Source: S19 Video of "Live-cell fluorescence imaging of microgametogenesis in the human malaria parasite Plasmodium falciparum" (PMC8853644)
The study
The authors film live male gametocytes of P. falciparum (NF54 strain), grown in human red blood cells, after activation to form male gametes with xanthurenic-acid medium at room temperature. They also test how inhibitors affect this process.

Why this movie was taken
It is one of the drug-treatment movies. The gametocytes were incubated with 10 µM 1294, an inhibitor of the kinase CDPK4, for 3 h at 37°C before imaging. SiR-tubulin (magenta) labels microtubules, Vybrant DyeCycle Violet (blue) labels DNA, and WGA-488 (green) labels the red blood cell membrane. Widefield z-stacks (0.2 µm steps) were deconvolved. The main panel is a 3D sectioned view in a white bounding box with X, Y, Z axes; the inset marked MIP is the 2D maximum intensity projection, and its orientation may differ from the main view. No clock or scale bar is visible in the frames supplied; the frame interval and exact time after activation are not stated for this movie.

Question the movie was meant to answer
In a 1294-treated gametocyte, what happens over time to cell shape, the tubulin and DNA signals, and the red blood cell membrane signal?

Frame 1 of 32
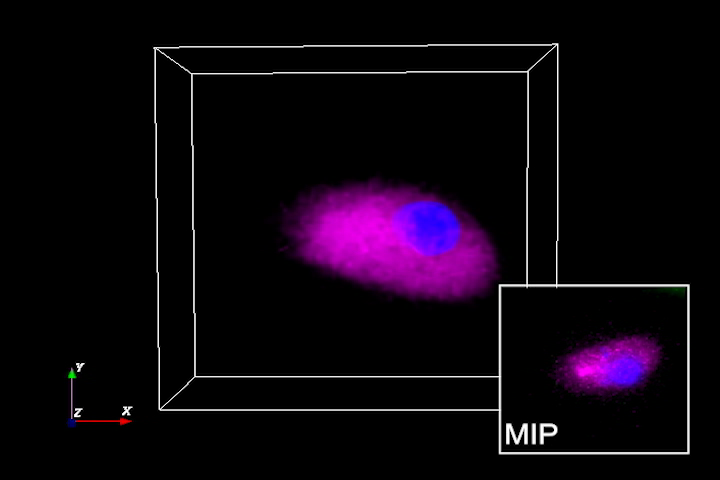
This is a male gametocyte of *P. falciparum*, a sexual-stage parasite that matures inside a human red blood cell and waits for uptake by a mosquito. Other work shows that a temperature drop and xanthurenic acid trigger cGMP and calcium signalling, which activates CDPK4. The parasite then rounds up, replicates its genome three times (1N to 8N), builds mitotic spindles and axonemes from a microtubule-organising centre, escapes its host cell and releases up to eight flagellated gametes. CDPK4 helps start DNA replication and, in *P. berghei*, also acts later in gamete formation, so 1294 tests which of these steps can proceed when the kinase is inhibited.

The parasite is still elongated, so it has not completed rounding. Its DNA sits in one compact, off-centre nucleus, with no sign of division, though this view cannot give its ploidy. Tubulin fills the cell diffusely, without resolved axonemes or a spindle; the projection shows a brighter focus beside the nucleus, possibly an organising centre or early microtubule assembly. WGA does not outline the host cell; the only trace, at the inset's edge, probably belongs to a neighbour. Weak labelling could explain this, so the missing outline does not establish egress.

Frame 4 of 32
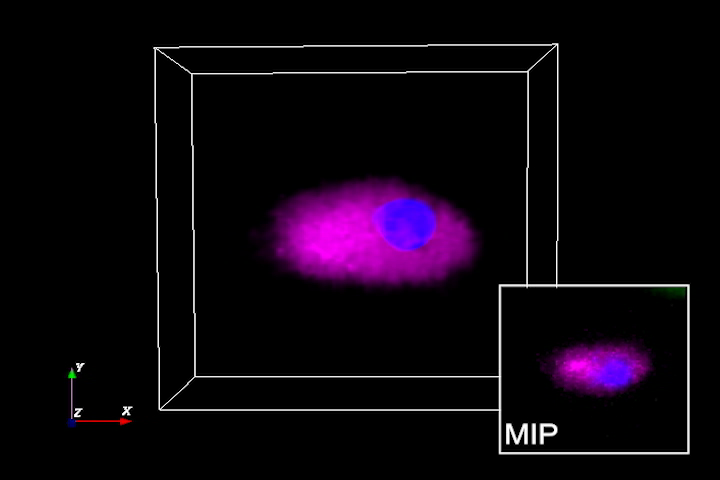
The gametocyte has made no clear progress toward gamete formation over this interval. It remains elongated, with much the same length and width, so rounding has not advanced. The whole cell has drifted and turned slightly, carrying its nucleus and tubulin-rich region together, which fits passive movement better than active remodelling.

The DNA stays in one compact mass of about the same size, drawn slightly toward the tubulin-rich side. The small differences in its brightness and outline are no evidence of replication or division. Tubulin is still mostly diffuse, which probably means much of it is unassembled, and no spindle or axoneme can be resolved. Its bright focus in the projection persists, so it is unlikely to be noise, but it lies a little away from the nuclear edge, which weakens my earlier suggestion of an organising centre. It could equally be a local tubulin pool or a remnant of the gametocyte's own microtubules.

This fits an early block by 1294, but a parasite that is slow to activate would look the same so far.

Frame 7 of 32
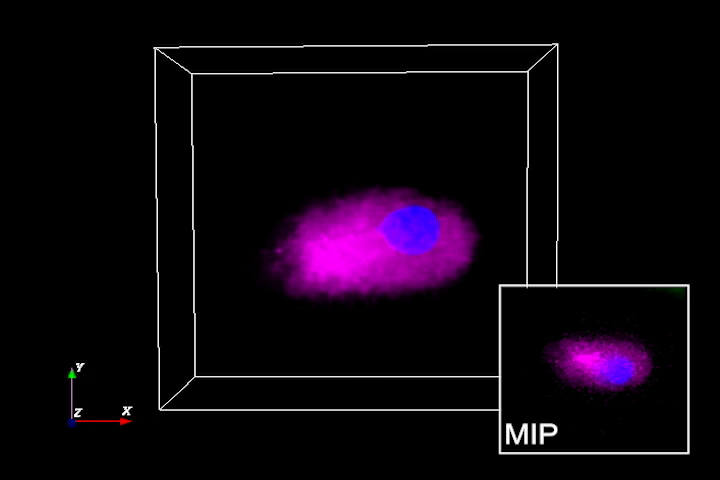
The gametocyte's tubulin-bright region is spreading, while its shape stays as it was. SiR-tubulin is bright over a broader area in the half of the cell away from the nucleus, although the contrast between the two halves is unchanged, and in the projection the former focus widens and reaches toward the nuclear edge. Because this probe fluoresces more when bound to microtubules, some local assembly or bundling is possible. Continuing dye uptake or a change in cell tilt could do the same, and no filament, spindle or axoneme is resolved. It also means the diffuse signal is weaker evidence for unassembled tubulin than I suggested earlier.

The DNA remains a single compact mass, and its outline is about a tenth smaller. That gives no sign of genome replication, and could be dye loss, tilt or slight compaction. Its tip toward the tubulin-rich region persists and looks sharper, perhaps marking a link to microtubules, though it could be only nuclear shape. The cell tilts again but stays elongated. CDPK4 inhibition would explain the unreplicated-looking nucleus better than the missing rounding, because *P. falciparum* males lacking CDPK4 still become spheroid when activated (PMC8561384).

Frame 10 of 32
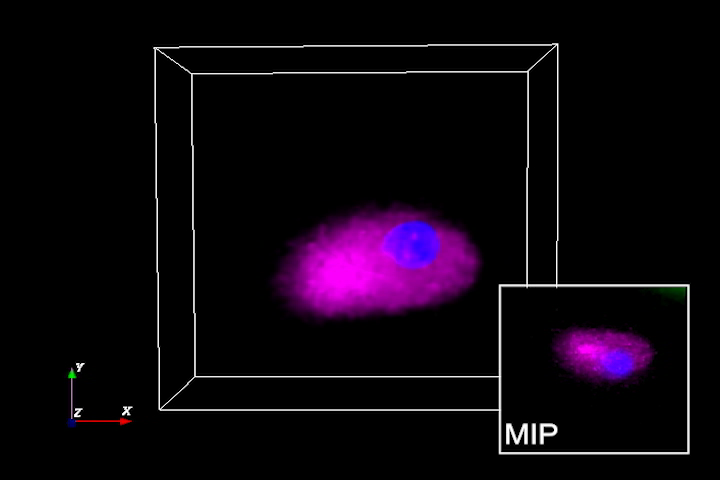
The gametocyte still shows no genome replication, and the tubulin build-up of the last interval has not progressed. SiR-tubulin stays concentrated in the half away from the nucleus, but in the projection the bright patch is more compact and its extension toward the nucleus has faded. Growing spindle or axoneme microtubules should sharpen into lines, so this weakens my suggestion of local assembly and favours a shifting tubulin pool or a change in tilt.

The nucleus is undivided, and its DNA outline has shrunk again, by a little under a tenth, which is the opposite of what replication should do, though dye loss could cause it. Its pointed tip is now blunt, so that tip is poor evidence for a microtubule link. Small tubulin flecks over it probably lie above or below the DNA.

The cell looks about 3% shorter as its faint tapered end recedes. This is too small to count as rounding, and tilt could explain it. More WGA signal appears at the inset's edge, probably from a neighbouring red cell. That makes general staining failure less likely, though the state of this parasite's host membrane remains unresolved.

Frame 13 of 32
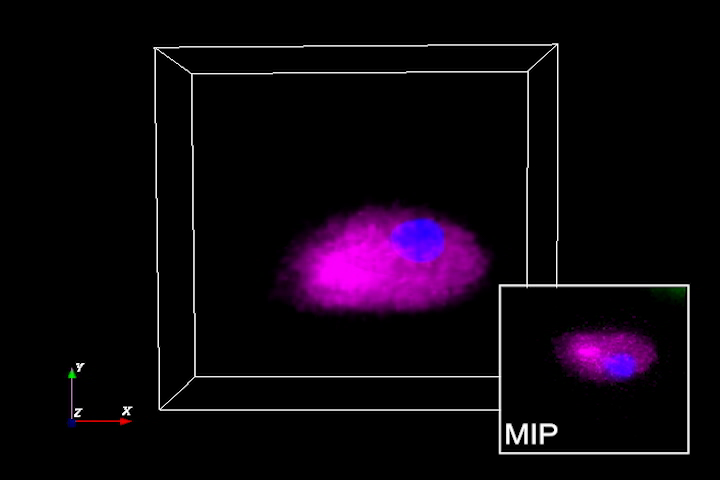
The gametocyte has not rounded up, and its genome remains in one compact nucleus. Its length and width are unchanged and it is still tapered at the tubulin-rich end, so the slight shortening I noted last time has not continued.

The nucleus is flatter, and its DNA outline is about a tenth smaller again, so nothing suggests replication; dye loss, tilt or compaction could each shrink it. The tubulin flecks over it have gone, as expected if they lay above or below the DNA. SiR-tubulin is only marginally brighter in the same half of the cell, and in the projection it still forms a short, dense patch, separated from the nuclear edge by about a fifth of the cell's length. The patch's persistence suggests a stable local structure or pool, perhaps bundled microtubules, but it has not lengthened into an axoneme or formed a resolvable spindle.

This continues to fit a block before replication under 1294, although a gametocyte that never activated would look the same. The neighbour's WGA signal persists at a similar level, and this parasite's host membrane is still unseen, so egress cannot be judged.

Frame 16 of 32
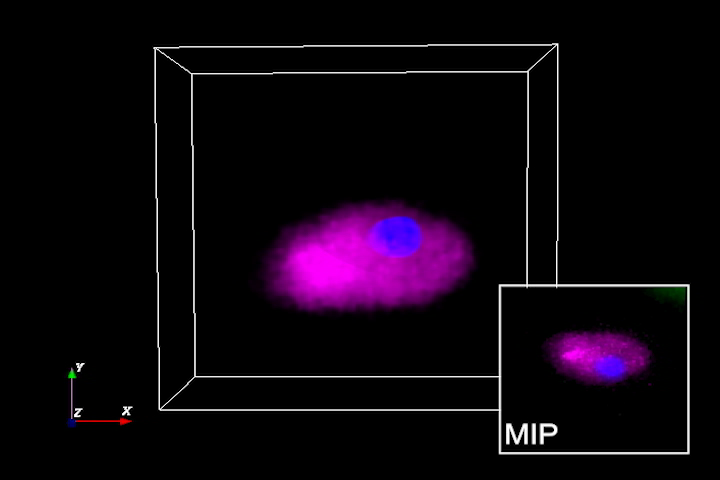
The gametocyte remains elongated, with no new step toward gamete formation. The whole cell has drifted, carrying its nucleus and tubulin-rich region together at nearly the same spacing and with no clear change in length, so this is passive movement rather than rounding.

The DNA is still one compact mass, giving no sign of replication or division. Its outline has shrunk by about another tenth, and is now roughly 40% smaller in area than at the start. The cell has barely changed its own outline over that time, so tilt alone is a weak explanation. Loss of DNA dye is likely and chromatin compaction possible. Its tubulin-facing side looks fainter, which could be dye loss or overlapping tubulin signal.

The SiR-tubulin patch keeps its place within the moving cell. Free tubulin should disperse quickly, so this persistence makes the shifting pool I favoured earlier less likely and points to bound tubulin, perhaps a short microtubule bundle, or simply a thicker part of the cell. SiR-tubulin is taxane-based and can itself stabilise microtubules, so a bundle need not mean activation. The patch is not growing into a spindle or axoneme, which still fits CDPK4 inhibition but cannot prove it.

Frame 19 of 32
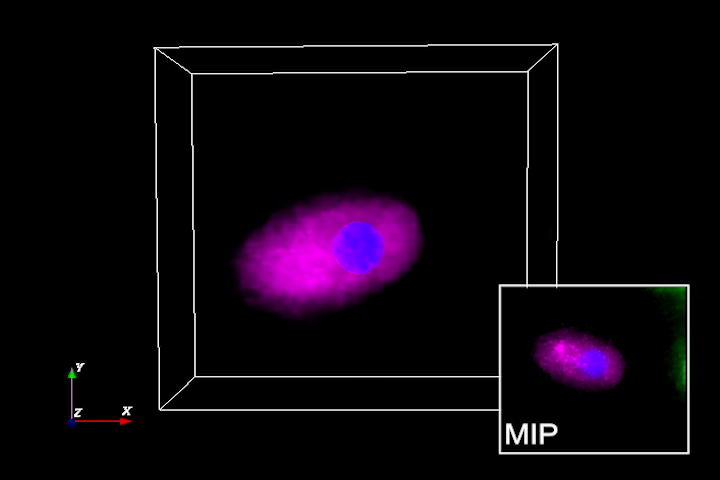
The gametocyte has turned and drifted rather than moved on toward gamete formation. It looks about a tenth shorter and slightly stubbier but no clearly wider; true rounding should widen the cell as it shortens, so end-on tilt is the likelier explanation, although slight rounding cannot be excluded.

The nucleus now looks round and lies nearer the cell's midline, as a flattened nucleus would when seen from another side. Its DNA outline is larger than at the last time point in both views. Because this comes with the turn and the outline is still smaller than at the start, it is not evidence of genome replication, and the nucleus remains undivided.

SiR-tubulin stays strongest in the same half, but its patch is more diffuse, and in the projection it has shrunk to a small spot. A short bundle seen nearer end-on could look like this, as could partial loss of bound tubulin; neither looks like axoneme growth.

WGA now marks more of the neighbouring red cell, so the stain clearly works nearby. That makes the missing outline here more notable, but as it was absent from the start, it does not show egress during the movie.

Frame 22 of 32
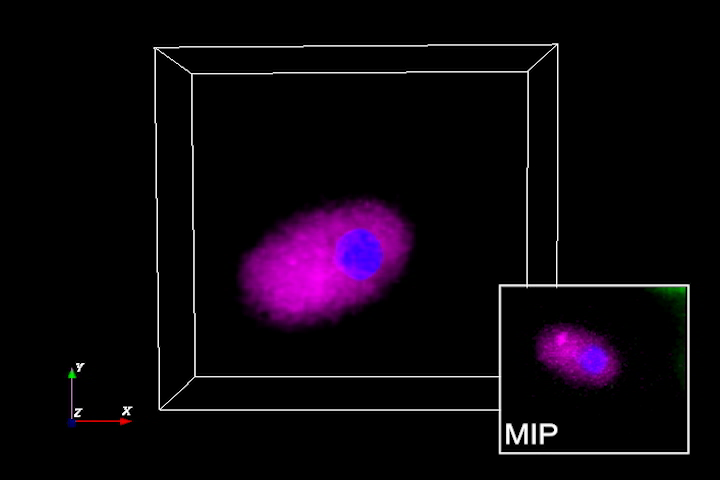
The gametocyte may be rounding very slightly, but its nuclear programme has not moved. It is a little shorter and about 3-4% wider in both views, which partly meets the test for rounding I set last time. The change is small and the cell has turned again, so tilt remains a good explanation. It is still clearly oval. In other work, *P. falciparum* males lacking CDPK4 still become spheroid on activation but make no flagella (PMC8561384), so a partial shape change would not contradict CDPK4 inhibition.

The nucleus is no larger and remains one compact mass, with no sign of replication or division.

SiR-tubulin looks smoother in the sectioned view, but it is still stronger in the half away from the nucleus, by much the same ratio as before. The small spot in the projection persists, still apart from the nucleus and nearer the cell margin, which argues against a spindle pole and suggests a stable tubulin-rich structure, perhaps a remnant bundle. No axoneme is resolved.

The neighbour's WGA signal has receded, and this parasite's host membrane remains unseen.

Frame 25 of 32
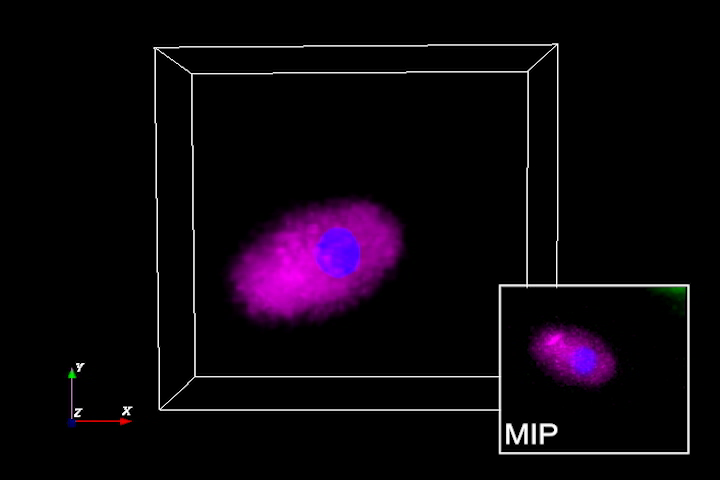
The gametocyte still shows no advance toward gamete formation. It keeps nearly the same length and width and is still oval, so it has neither rounded further nor returned to its earlier length.

The nucleus sits nearer the cell's middle in both views, by about a twentieth of the cell's length, yet stays at the same distance from the tubulin spot. Because the two structures keep their spacing, a small roll or tilt of the whole parasite explains this better than active nuclear migration. The DNA remains one compact, undivided mass, no larger than before.

The SiR-tubulin spot has become a short streak in the same place. This supports a small microtubule bundle, perhaps now lying more side-on, so its earlier shrinkage was probably orientation rather than loss. Some new assembly is possible, but the streak covers only about a fifth of the cell's length and does not reach the nucleus, so it is not a recognisable spindle or an extended axoneme. The unchanged nucleus and missing axonemes fit CDPK4 inhibition.

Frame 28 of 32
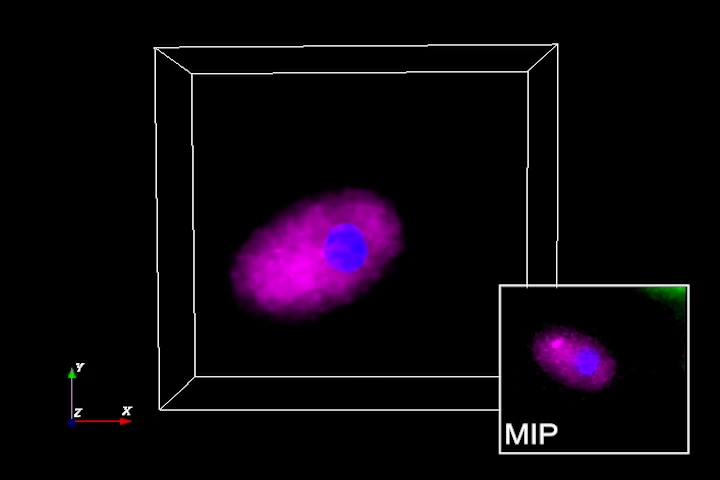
The gametocyte stays arrested: it is still oval, with nearly the same length and width, so the shorter form it took on earlier is being held without further rounding. Its DNA remains one compact, undivided mass of nearly unchanged size, which gives no sign of genome replication. The small shift of the nucleus toward its own end of the cell reverses part of the last interval's apparent centring, as expected if the whole parasite rocks slightly.

The SiR-tubulin streak has shortened and thickened but is still slightly elongated, in the same half of the cell and apart from the nucleus. A growing axoneme should lengthen rather than shorten, so the new assembly I allowed for last time is now less likely. The streak's area is almost unchanged, so a short, stable bundle changing its tilt explains both forms best.

WGA brightens on the neighbouring red cell but still does not outline this parasite, leaving the state of its host membrane unresolved. The lack of nuclear progress remains consistent with CDPK4 inhibition. The incomplete rounding is not explained by it, since males lacking the kinase can round up (PMC8561384).

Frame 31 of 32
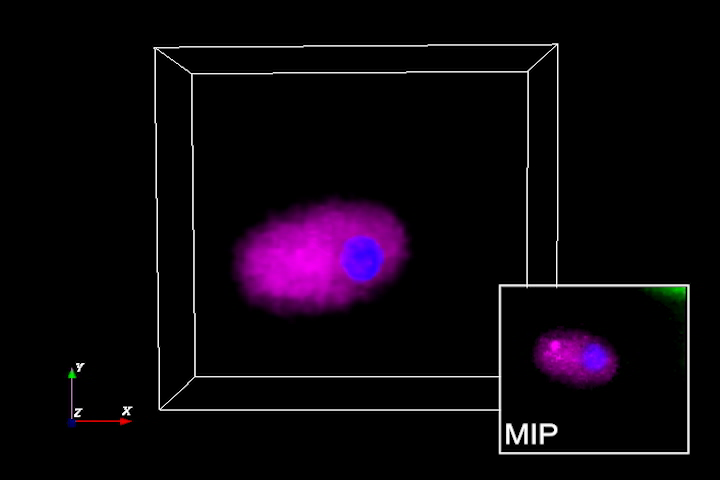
The gametocyte ends this interval without any recognisable nuclear or flagellar step of gamete formation. The whole cell has turned by roughly ten degrees with little change in length or width and is still oval, so rounding has not been completed.

The nucleus remains a single compact mass, no larger than before, with no sign of genome replication or division. It sits closer to its own end of the cell, and in the projection its gap from the tubulin spot has widened slightly. A roll of the parasite could do this, but a small nuclear shift is possible. Either way, nothing suggests that a spindle holds the two together.

SiR-tubulin stays strongest in the half away from the nucleus, and its short streak is now a compact spot, with no axoneme extending from it. A short, stable bundle remains the best guess.

WGA marks only the neighbour, so egress cannot be judged. Overall, the undivided nucleus and missing axonemes are as expected if CDPK4 inhibition blocks an early step. The incomplete rounding is not, because males lacking CDPK4 can still become spheroid (PMC8561384), so weak or failed activation, or another effect of the drug, remains possible.

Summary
In other work, an activated male gametocyte rounds up, replicates its genome to 8N, builds spindles and axonemes, and leaves its red cell. In *P. berghei*, CDPK4 starts replication and the first spindle (PMC5457135). With 1294 present, this parasite completed no recognisable step of that programme. No clock is shown, so times are frame numbers. Each image repeats for two or three frames, so the movie holds only eleven time points.

At frame 1 it was elongated, with one compact nucleus and mostly diffuse tubulin. Through frame 16 it kept its length, SiR-tubulin grew slightly stronger in the half away from the nucleus, and the DNA outline shrank steadily by about 40% in area. Between frames 16 and 22 it turned and shortened, and it stayed shorter to frame 31: about a fifth less than at frame 1, with little gain in width (length to width about 1.9 before, 1.6 after). Because this lasted, slight rounding is plausible, although tilt remains possible. A small tubulin focus persisted, streak-like at frame 25 and compact at frame 31. The DNA never divided.

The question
The movie answers this partly. Cell shape: the gametocyte goes from elongated to a shorter oval but never becomes round (frames 1, 16, 25, 31). DNA: it stays a single undivided mass, and its outline shrinks rather than grows, giving no sign of replication, though ploidy was not measured. Tubulin: SiR-tubulin stays mostly diffuse and polarised, with one small focus and no resolved spindle or axoneme; in the untreated S2 Video a spindle, divided DNA and growing axonemes are plain. Host membrane: WGA shows only a probable neighbouring red cell, and this parasite has no outline from frame 1, so egress cannot be judged, although S2 and the 1294-treated S20 show that the stain can outline a host cell brightly. The nuclear and axonemal arrest fits CDPK4 inhibition. The incomplete rounding does not follow from it: males lacking CDPK4 become spheroid (PMC8561384), and the 1294-treated S18 cell shortens to nearly round, though it may also have turned. Weak or failed activation cannot be excluded.

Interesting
First, the tubulin focus persists a fifth to a third of a cell length from the nuclear edge and alternates between streak and spot (frames 16, 25, 31). It could be a remnant microtubule bundle. A stalled organising centre is less likely so far from the nucleus, although *P. berghei* cdpk4 mutants keep a single nuclear one with a short microtubule structure (PMC11933671). I am moderately sure it is real, as the 1294-treated S22 cell also has a focus away from its nucleus. Expansion microscopy with tubulin and centrin or kinesin-8B markers, with and without SiR-tubulin, would test this.

Second, the DNA outline shrinks mainly before frame 16, while the cell keeps its outline, so reorientation is a weak explanation. Dye loss or bleaching is likely, because the display is saturated over the nucleus and the outline also shrinks in S18 and S22; chromatin compaction is possible. My confidence in compaction is low. Integrated DNA fluorescence through full z-stacks, compared with fixed, DNA-stained cells, would separate these.

Third, the cell shortens without nuclear progress, which could mean that partial rounding proceeds while replication is blocked. My confidence is low to moderate, because tilt was not excluded. Measuring three-dimensional axes and volume in many treated, untreated and unactivated males, plus a parasite carrying a 1294-resistant CDPK4, would test it.

